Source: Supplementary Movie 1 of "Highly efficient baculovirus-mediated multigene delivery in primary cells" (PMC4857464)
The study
The authors build a baculovirus-based vector carrying several genes at once and test it for delivering and expressing them in mammalian and other cells.

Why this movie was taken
To test whether transduced cells still function, using uptake of a growth factor. COS7 cells, which make EGF receptor naturally, received one virus encoding mTFP1-RAB7 (late endosome marker), mCitrine-RAB5 (early endosome marker) and mCherry-RAB11A (recycling endosome marker). About 40 h later, Cy5-labelled EGF was added and cells were followed for 180 min. Display colours: EGF red, RAB5 cyan, RAB7 green, RAB11 blue. Left: the live cell, with a white box that appears to mark the enlarged region. Middle: higher magnification, EGF with each RAB in turn, raw (top) and after Squassh computer segmentation (bottom). Right: graph of the percentage of EGF colocalizing with each RAB; the curves are already complete in the first frame, and a dashed line marks the current time. The movie has 180 frames, so about 1 min per frame (inferred). Scale bars 10 µm.

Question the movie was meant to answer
With which labelled compartments does EGF overlap after it is added, and does this change over time?

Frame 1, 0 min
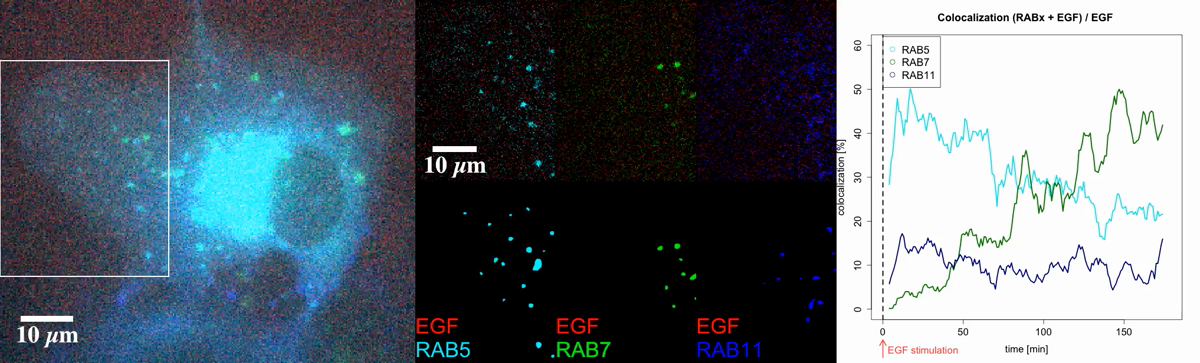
This COS7 cell carries three RAB GTPases that mark successive or alternative stations of its endocytic pathway. From other work, EGF binding activates the EGF receptor, and the pair is internalized into early endosomes bearing RAB5. From there, receptors either recycle to the surface, partly through RAB11 endosomes, or are sorted into intraluminal vesicles as endosomes exchange RAB5 for RAB7 and move toward lysosomal degradation. The experiment asks whether a cell making all three tagged RABs from one virus still carries EGF along this route.

At present the cell is at its starting point. All three markers are expressed, and the endosomes exist before any cargo arrives: segmentation finds scattered RAB5 puncta in the boxed cytoplasm, with fewer RAB7 and RAB11 structures. No EGF objects are segmented, and the EGF channel shows only grainy background, so uptake is not yet detectable. RAB5 is also concentrated in a dense mass against the nucleus, probably crowded perinuclear endosomes plus overexpressed protein; individual organelles cannot be resolved there. The haze through the cytoplasm probably includes soluble RABs, which normally cycle between membrane and cytosol. The plotted curves describe later times, so they say nothing about this moment.

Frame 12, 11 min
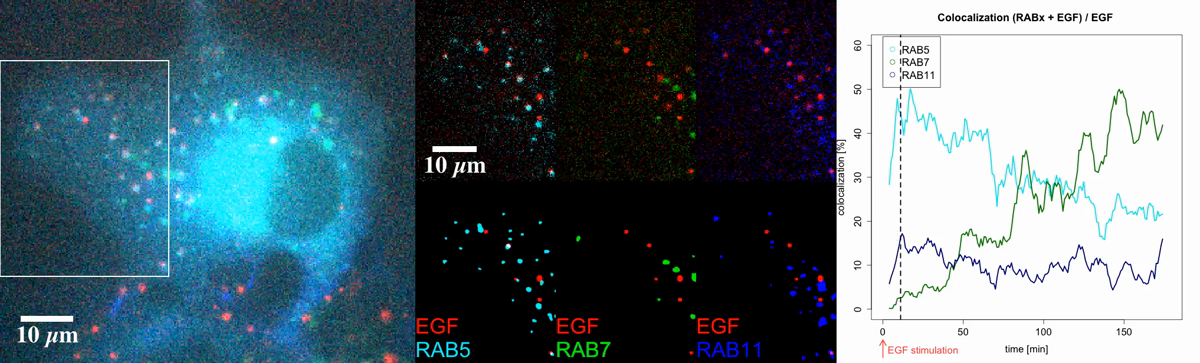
The cell has begun to take up EGF and delivers much of it to early endosomes almost at once. Discrete EGF puncta emerge by about 4 min, then brighten through 6 to 11 min as ligand probably concentrates by receptor clustering, internalization and endosome fusion. The first EGF objects segmented, at 5 to 7 min, already lie mostly on RAB5 in the peripheral cytoplasm. The plotted RAB5 climb from just under 30% to nearly 50% is therefore not gradual delivery: each point behaves like a 10-min average of the boxed area, and the earliest ones include minutes with no EGF to count. RAB7 structures mostly lie apart from EGF, at only a few percent overlap, so late endosomes exist but have received little cargo. RAB11 overlap reaches roughly 15%, where chance alignment would give about 4 to 6%; some of it could be early recycling.

EGF without RAB5 may be in surface clusters, newly formed vesicles, or endosomes with too little tagged RAB5 to segment. EGF also gathers in puncta in the adjoining area with little RAB5 signal, probably weakly expressing neighbours, suggesting uptake does not require the tagged RABs. By 9 min a bright EGF spot lies beside the nucleus, perhaps after inward transport.

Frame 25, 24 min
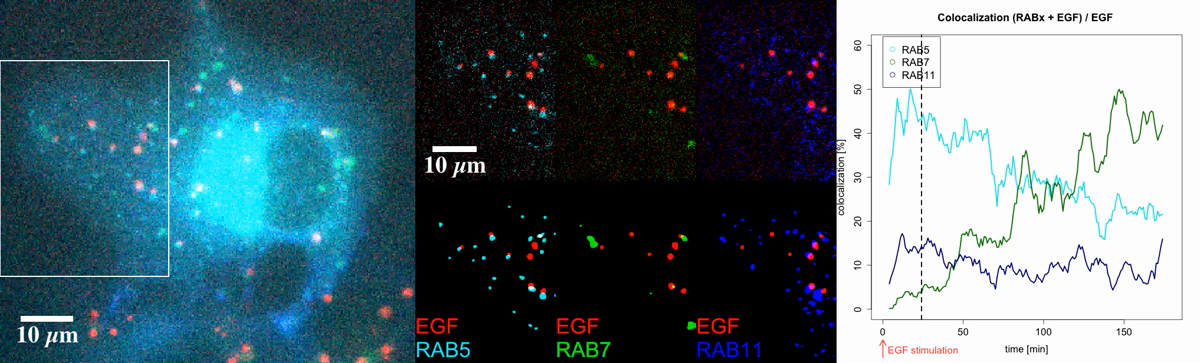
EGF is now held mainly in early endosomes, with the RAB5 share levelling off and little transfer to late endosomes yet. RAB5 overlap peaks near 50% at about 17 min, then eases to the low 40s. RAB7 overlap creeps up only to about 4 to 5%, and most RAB7 structures, including a large one in the peripheral cytoplasm, still carry no detectable EGF. EGF puncta grow somewhat larger and brighter, consistent with continued uptake and fusion of early endosomes that pool their cargo.

EGF also builds up within the RAB5-rich mass beside the nucleus, from about 6 spots at 11 min to about 9 to 12 by 22 to 25 min, and faster than in the rest of the field. This fits inward transport, probably by dynein along microtubules, but uptake above or below the mass could contribute: single endosomes cannot be tracked at this interval, and RAB5 overlap inside the mass cannot be judged. Some cargo thus probably moves inward before most of it acquires RAB7. RAB11 overlap holds near 13 to 15%, so the plot shows no growing recycling pool.

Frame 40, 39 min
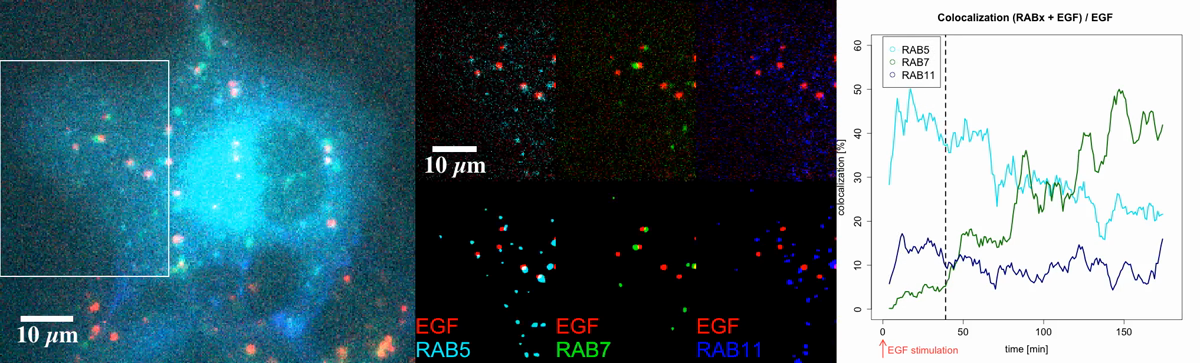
EGF is still mostly in early endosomes, but some carriers are starting to meet RAB7, at first only briefly. At 30 min several EGF puncta in the boxed cytoplasm partly overlap RAB7. By 32 min the RAB7 structures sit beside EGF with no overlap, and partial overlap returns on a few puncta by 37 to 39 min. Plotted RAB7 overlap, an average over about 10 min, stays near 4 to 5% for most of the interval and only begins to turn upward at its end. RAB5 overlap slips from the low 40s to the upper 30s.

In other cells, MON1-CCZ1 helps RAB7 replace RAB5 on maturing endosomes (PMC7239660), which would fit the later contacts. Contacts that come and go could equally be late endosomes docking with EGF carriers, or organelles moving between channel exposures. Other EGF puncta keep strong RAB5, so any conversion is unsynchronized.

RAB11 overlap falls from about 15% to 10%, giving no sign of a growing recycling pool. EGF spots persist around the nucleus and within the RAB5-rich mass, changing position between frames, so these carriers remain mobile.

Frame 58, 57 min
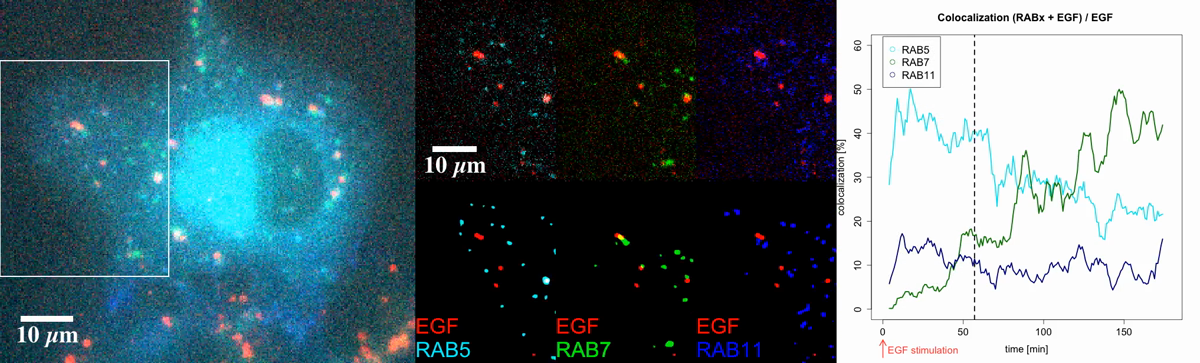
EGF-carrying endosomes are now acquiring RAB7 in appreciable numbers, while the overall RAB5 share holds. RAB7 overlap climbs quickly from about 5% to about 17% by roughly 50 min, then levels off near 15 to 17%, several times what chance alignment would give; RAB5 overlap stays around 40%. The two signals are often on different carriers: in more than half of sightings, an EGF object touching RAB7 has no RAB5 on it, while other EGF objects stay RAB5-positive. Those carriers may already have converted, or have received EGF by fusing with late endosomes, while continuing uptake may refill the early pool. A minority show both RABs, as endosomes in the middle of conversion would.

In the peripheral cytoplasm, an elongated EGF structure partly overlaps RAB7 at 57 min, whereas another EGF punctum remains strongly RAB5-positive, so maturation is still unsynchronized. Large EGF puncta persist as a shifting cluster near the nucleus and RAB5-rich mass, perhaps because endosomes are tethering or fusing there. RAB11 overlap remains near 10 to 12%; one EGF spot coincides with RAB11 at 51 min but not at 57 min, too brief to establish recycling.

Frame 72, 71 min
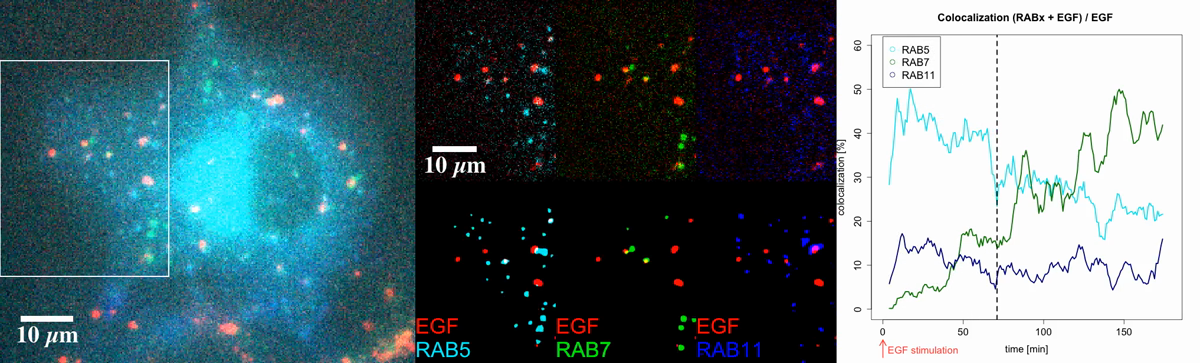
EGF carriers probably keep much of their RAB5 in this interval, although the plotted share suggests a sudden loss. RAB5 overlap holds near 40% until about 65 min, then falls to roughly 24% by 71 min, while RAB7 stays near 14 to 16%. One large EGF punctum in the cytoplasm nearest the nucleus shows why this should not be read as abrupt shedding. Segmented RAB5 covers most of it at 68 and 70 min but none of it at 69 and 71 min, while the raw RAB5 signal there stays above its surroundings throughout. RAB5 at a level close to the detection limit would flip like this without leaving the membrane.

With only five or six EGF objects in view, such flips can move the curve by many points. In other cells a single endosome completes RAB5-to-RAB7 conversion within about 4 min (PMC8635980), so fast loss is possible, but here no RAB7 is segmented on the punctum at those times. RAB11 overlap also dips, to about 5%; a large EGF punctum does overlap RAB11 at 71 min, but this contact is intermittent and gives no evidence for sustained recycling. Farther out, an elongated EGF structure overlaps RAB7 at 66 to 69 min and small EGF puncta partly do at 71 min, so late-endosome association continues.

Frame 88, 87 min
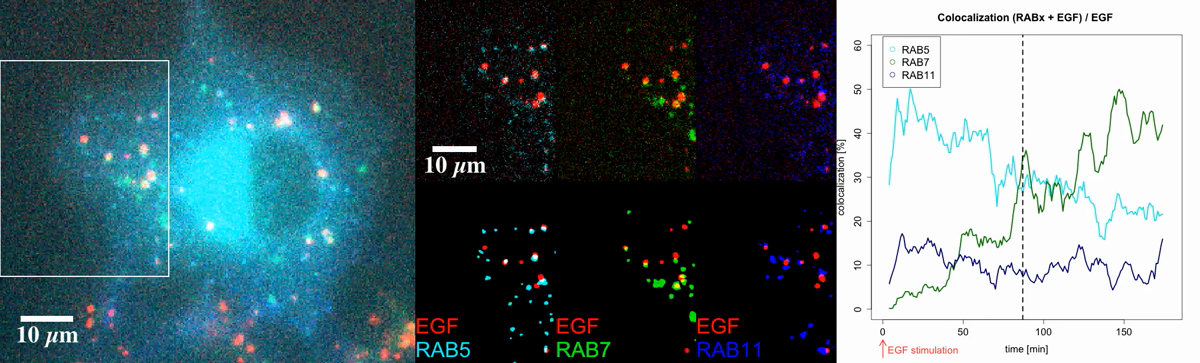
EGF is now moving into late endosomes in a second, faster wave. RAB7 overlap stays near 15 to 17% until about 79 min, then doubles to roughly 35% by 87 min, drawing level with and passing RAB5 at about 85 min. In the cytoplasm nearest the nucleus, large EGF puncta touch RAB7 only intermittently at first. By 84 to 87 min, enlarged RAB7 structures cluster around them and two puncta clearly overlap RAB7. This could be RAB7 recruitment onto maturing EGF carriers, or existing late endosomes docking and fusing with them; the clustering suggests the latter contributes, though single organelles cannot be followed.

RAB5 overlap recovers to about 33% near 80 min, then settles near 27 to 29%. The large EGF punctum nearest the nucleus shows strong RAB5 again at 74 and 77 to 78 min, and at 78 min RAB7 overlaps part of it too, as a converting endosome or a docked late endosome would look. Several EGF puncta still carry RAB5 at 87 min, so RAB7 gain again runs ahead of RAB5 loss. RAB11 overlap remains near 8 to 10%, with no growing recycling pool.

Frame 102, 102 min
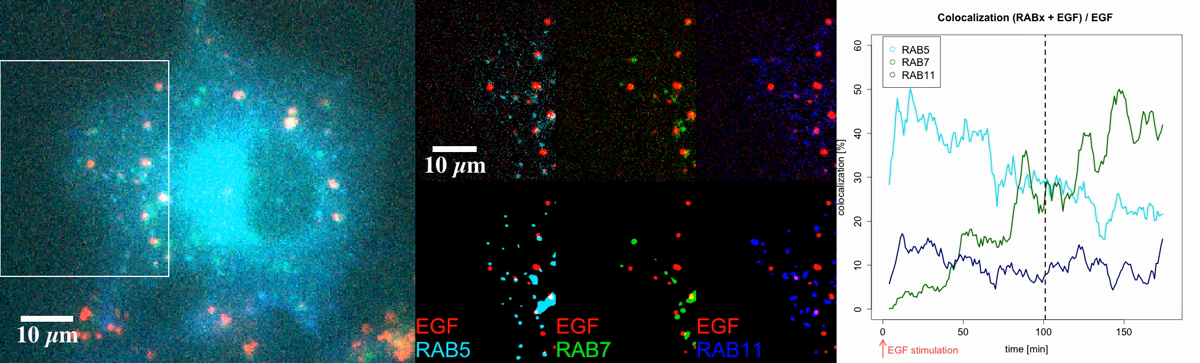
EGF stays split between early and late endosomes, and part of its RAB7 association reverses. RAB7 overlap peaks near 36% at about 89 min, drops below RAB5 again at about 93 min, reaches the low 20s by 97 to 99 min, then starts back up. RAB5 holds near 28 to 30%, so early endosomes briefly become the larger share again, and the lost RAB7 overlap does not return as RAB5 overlap.

The second wave noted at 87 min was therefore partly transient. Several large EGF puncta near the nucleus overlap RAB7 at 89 to 93 min, fewer do by 97 min, and clear overlap returns at 100 to 102 min. Late endosomes probably dock with EGF carriers and separate again, perhaps with brief fusion; organelles drifting out of focus or through the box edge could also contribute. At 102 min, one EGF carrier beside the RAB5-rich mass lies against both RAB7 and a large RAB5 patch, which could be a converting endosome or crowded neighbours. RAB11 stays around 6 to 9%, with only brief overlaps.

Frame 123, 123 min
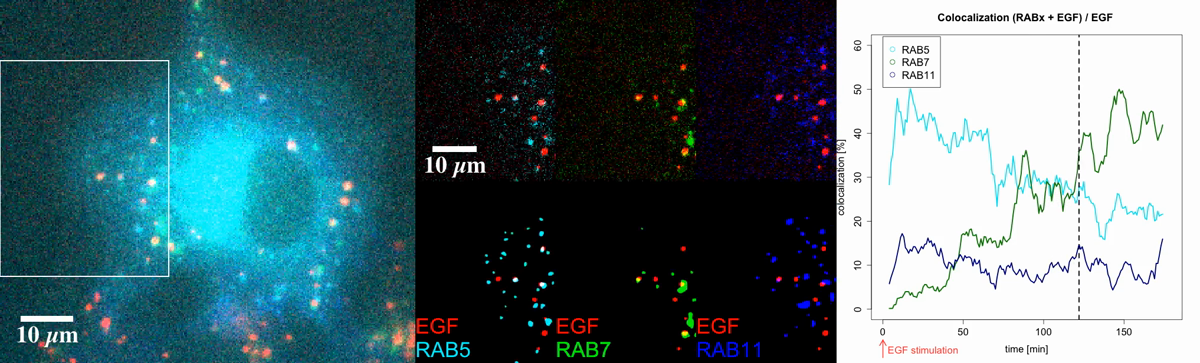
EGF carriers hold a mixed early/late identity for most of this interval, then begin a third gain of RAB7 at its end. RAB7 overlap fluctuates around 24 to 29% until about 119 min, then climbs into the 30s by 123 min, while RAB5 slips from the high to the mid or upper 20s. RAB7 now clearly exceeds RAB5, although part of the previous rise reversed.

Near the nucleus, EGF puncta repeatedly sit within or against RAB7 structures, with one partly enclosed by a large RAB7 body at 123 min. Late-endosome fusion or RAB7 recruitment could explain this. Farther out, an EGF punctum overlaps RAB7 but not segmented RAB5 at 123 min, whereas its neighbour carries RAB5 without RAB7. Carriers thus differ in stage even side by side, and RAB7 acquisition is not confined to the perinuclear cytoplasm.

RAB11 overlap rises from about 7 to 14%, including part of that RAB7-positive punctum. This may be limited recycling or crowding, and remains within its earlier range.

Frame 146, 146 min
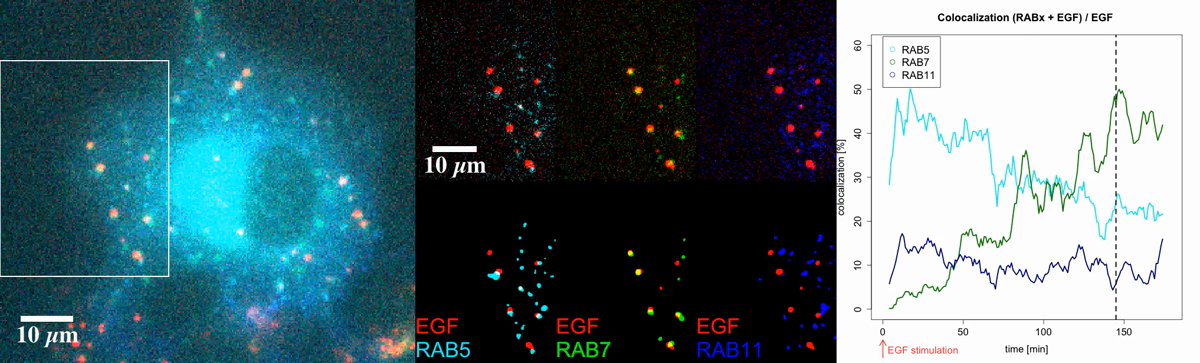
Late endosomes are becoming the main identifiable compartment for EGF, after another partial reversal. RAB7 overlap peaks near 40% at about 127 min, falls to the low 30s by 135 min, then climbs to nearly 50% by 146 min. RAB5 drops from the high 20s to about 16% near 138 min, but recovers to about 25% while RAB7 is rising. That parallel gain argues against a simple one-for-one swap; some carriers may hold both RABs, or still be meeting early endosomes. With so few EGF puncta in view, a handful can also move the curves.

At 123 to 131 min, large RAB7 bodies near the nucleus lay partly apart from EGF. By 146 min most segmented RAB7 coincides with large EGF puncta, as fusion or RAB7 recruitment would produce. Across the nucleus, EGF carriers gather in clumps at 127 to 138 min but are mostly separate by 146 min, suggesting reversible contacts too. RAB11 falls to about 5%, so no recycling pool builds. EGF puncta remain bright, so degradation is not evident.

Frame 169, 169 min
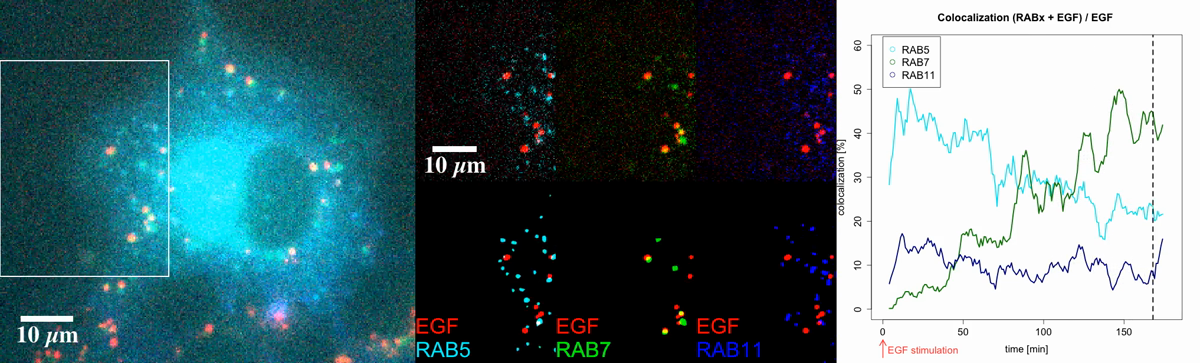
Late endosomes now hold a larger share of EGF than early endosomes, and the transfer has slowed to a fluctuating plateau. RAB7 overlap peaks near 50% at about 147 min, falls to the high 30s by about 156 min, then recovers to the low or mid 40s. RAB5 falls from about 26% to 21 to 24% and stays there, so a minority of EGF remains with early endosomes.

Two outer EGF carriers appear as one elongated, RAB7-overlapping object at 150 min but as two at 154 min, suggesting contact rather than lasting fusion. Afterwards, an outer EGF punctum keeps RAB7 on part of it in every frame through 169 min, with RAB5 only in occasional frames, as a carrier that has become a late endosome would. Nearer the nucleus, EGF carriers crowd with large RAB5 and RAB7 patches at 161 to 165 min, then partly separate; that crowding could inflate overlap with both.

In the boxed cytoplasm RAB11 rises briefly to about 10%, then returns to 6 to 8%. In the adjoining RAB5-poor area, probably a neighbouring cell, EGF increasingly gathers on a RAB11-rich patch, perhaps a perinuclear recycling compartment. Bright EGF puncta persist, so extensive degradation is still not evident.

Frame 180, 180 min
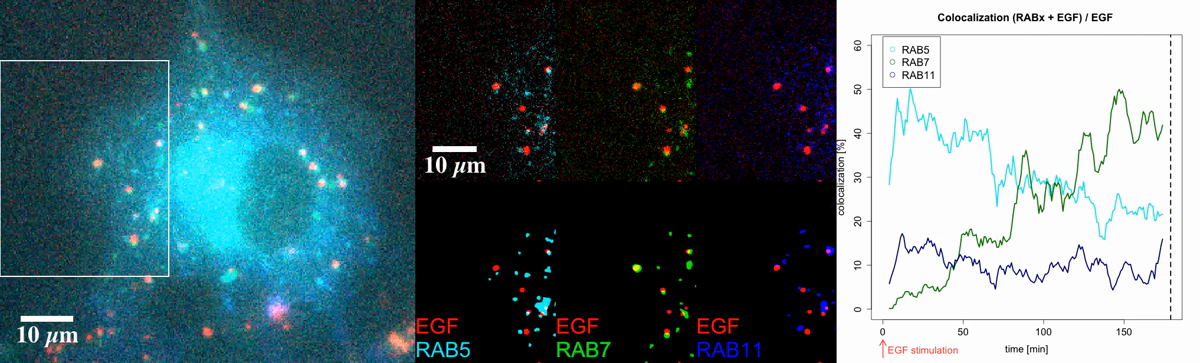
EGF ends the movie mainly with late endosomes, while a minority stays with early endosomes. RAB7 overlap finishes near 42% and RAB5 near 21%, roughly reversing their early ranking. The last plotted points, at about 174 min, appear to average the minutes on either side, so they already reflect most of the end of the movie. The outermost EGF carrier keeps RAB7 on it in every frame through 180 min, with RAB5 in only a few, which favours lasting RAB7 recruitment over a chance encounter. Nearer the nucleus, other EGF puncta gain and lose RAB7 overlap from frame to frame.

RAB11 overlap climbs from about 6 to 16% at the end of the plot, matching its early peak and several times the roughly 3 to 4% that chance alignment gives; several EGF puncta still touch RAB11 at 176 to 180 min. This could be a late recycling step. However, in other cells RAB11 compartments interact with endosomes throughout maturation (PMC8635980), and one site here carries RAB7 and RAB11 together. In the adjoining RAB5-poor area, EGF now forms a bright mass on a compact RAB11-rich patch.

EGF puncta remain bright, so degradation is not shown; the dye may also outlast its ligand. This transduced cell still internalizes and sorts EGF, though unevenly and with reversals.

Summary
COS7 cells bind EGF through their own receptors. In other work, internalized EGF enters RAB5 early endosomes, then either recycles, partly through RAB11, or moves to RAB7 late endosomes for degradation. Here all three RABs are expressed at 0 min, before EGF is detectable. EGF puncta appear by about 4 min, and the first ones segmented already overlap RAB5; RAB5 overlap peaks near 50% at about 17 min. EGF also builds up in the perinuclear RAB5-rich mass by 22 to 25 min, before much RAB7 association. RAB7 overlap then rises in steps: to about 17% by 50 min, 36% at 89 min, 40% at 127 min and 50% at 147 min, with partial reversals after the later peaks. RAB5 declines unevenly to about 21%; a plotted dip at 71 min comes partly from faint RAB5 slipping in and out of detection. RAB7 finishes near 42%, while RAB11 mostly stays between 5 and 17%. EGF carriers remain about as numerous and as bright against the background as earlier, so cargo has changed compartment, but its degradation is not shown.

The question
EGF overlaps mainly RAB5 at first and RAB7 later, while RAB11 overlap stays low without a sustained trend. RAB7 first passes RAB5 at about 85 min, falls behind again at about 93 min, and leads from about 119 min. The images agree: EGF puncta carry RAB5 at 11 and 39 min, meet enlarged RAB7 structures at 87 and 123 min, and an outer carrier keeps RAB7 in every frame from about 154 to 180 min. RAB5 and late RAB7 overlap far exceed chance alignment (about 2 to 9%), whereas RAB11 is usually only two to three times its chance level. The movie therefore answers when overlap changes, for this part of one cell, but only partly explains how. The curves behave like 10-min averages over about five to seven EGF objects, and overlap cannot separate RAB conversion from docking or crowding. In the companion movie, the same three RABs in endothelial cells taking up VEGF give RAB11 the highest early overlap, so the tags do not impose the order seen here.

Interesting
First, RAB7 association advances in bursts and reverses. Late endosomes may repeatedly dock with EGF carriers before lasting fusion or recruitment. In other cells one endosome converts within about 4 min (PMC8635980), so the slow rise probably reflects carriers converting at different times. Confidence is low to moderate, because few puncta or focus drift could produce the same swings. Fast volumetric tracking of single carriers, with and without HOPS tethering-complex depletion, would test it.

Second, the three overlaps total only about 45% of EGF near 71 min, yet few carriers are truly unmarked: only about 5 to 20% of EGF objects touch no RAB. RAB signals sit about 0.3 to 0.5 µm from EGF in a constant direction, probably from channel registration, which lowers area overlap on carriers about 1 µm wide. Confidence is moderate. Multicolour beads, and staining for endogenous RABs, EEA1 and LAMP1, would show whether a stage poor in both RAB5 and RAB7 exists.

Third, RAB7 overtakes RAB5 only at about 85 min, whereas PC9 lung cancer cells deliver EGF to late endosomes by 15 min (PMC2412912), and RAB5 forms a dense perinuclear mass. Excess RAB5 may delay maturation. Confidence is low without a control cell; comparing untransduced cells and graded RAB5 expression at the same EGF dose and temperature would test it.

Fourth, in a RAB5-poor neighbour, EGF gathers on a compact RAB11-rich patch between about 140 and 180 min. It may be held in a perinuclear recycling compartment, or merely crowd there. Confidence is low; following labelled receptor back to the surface would distinguish these.

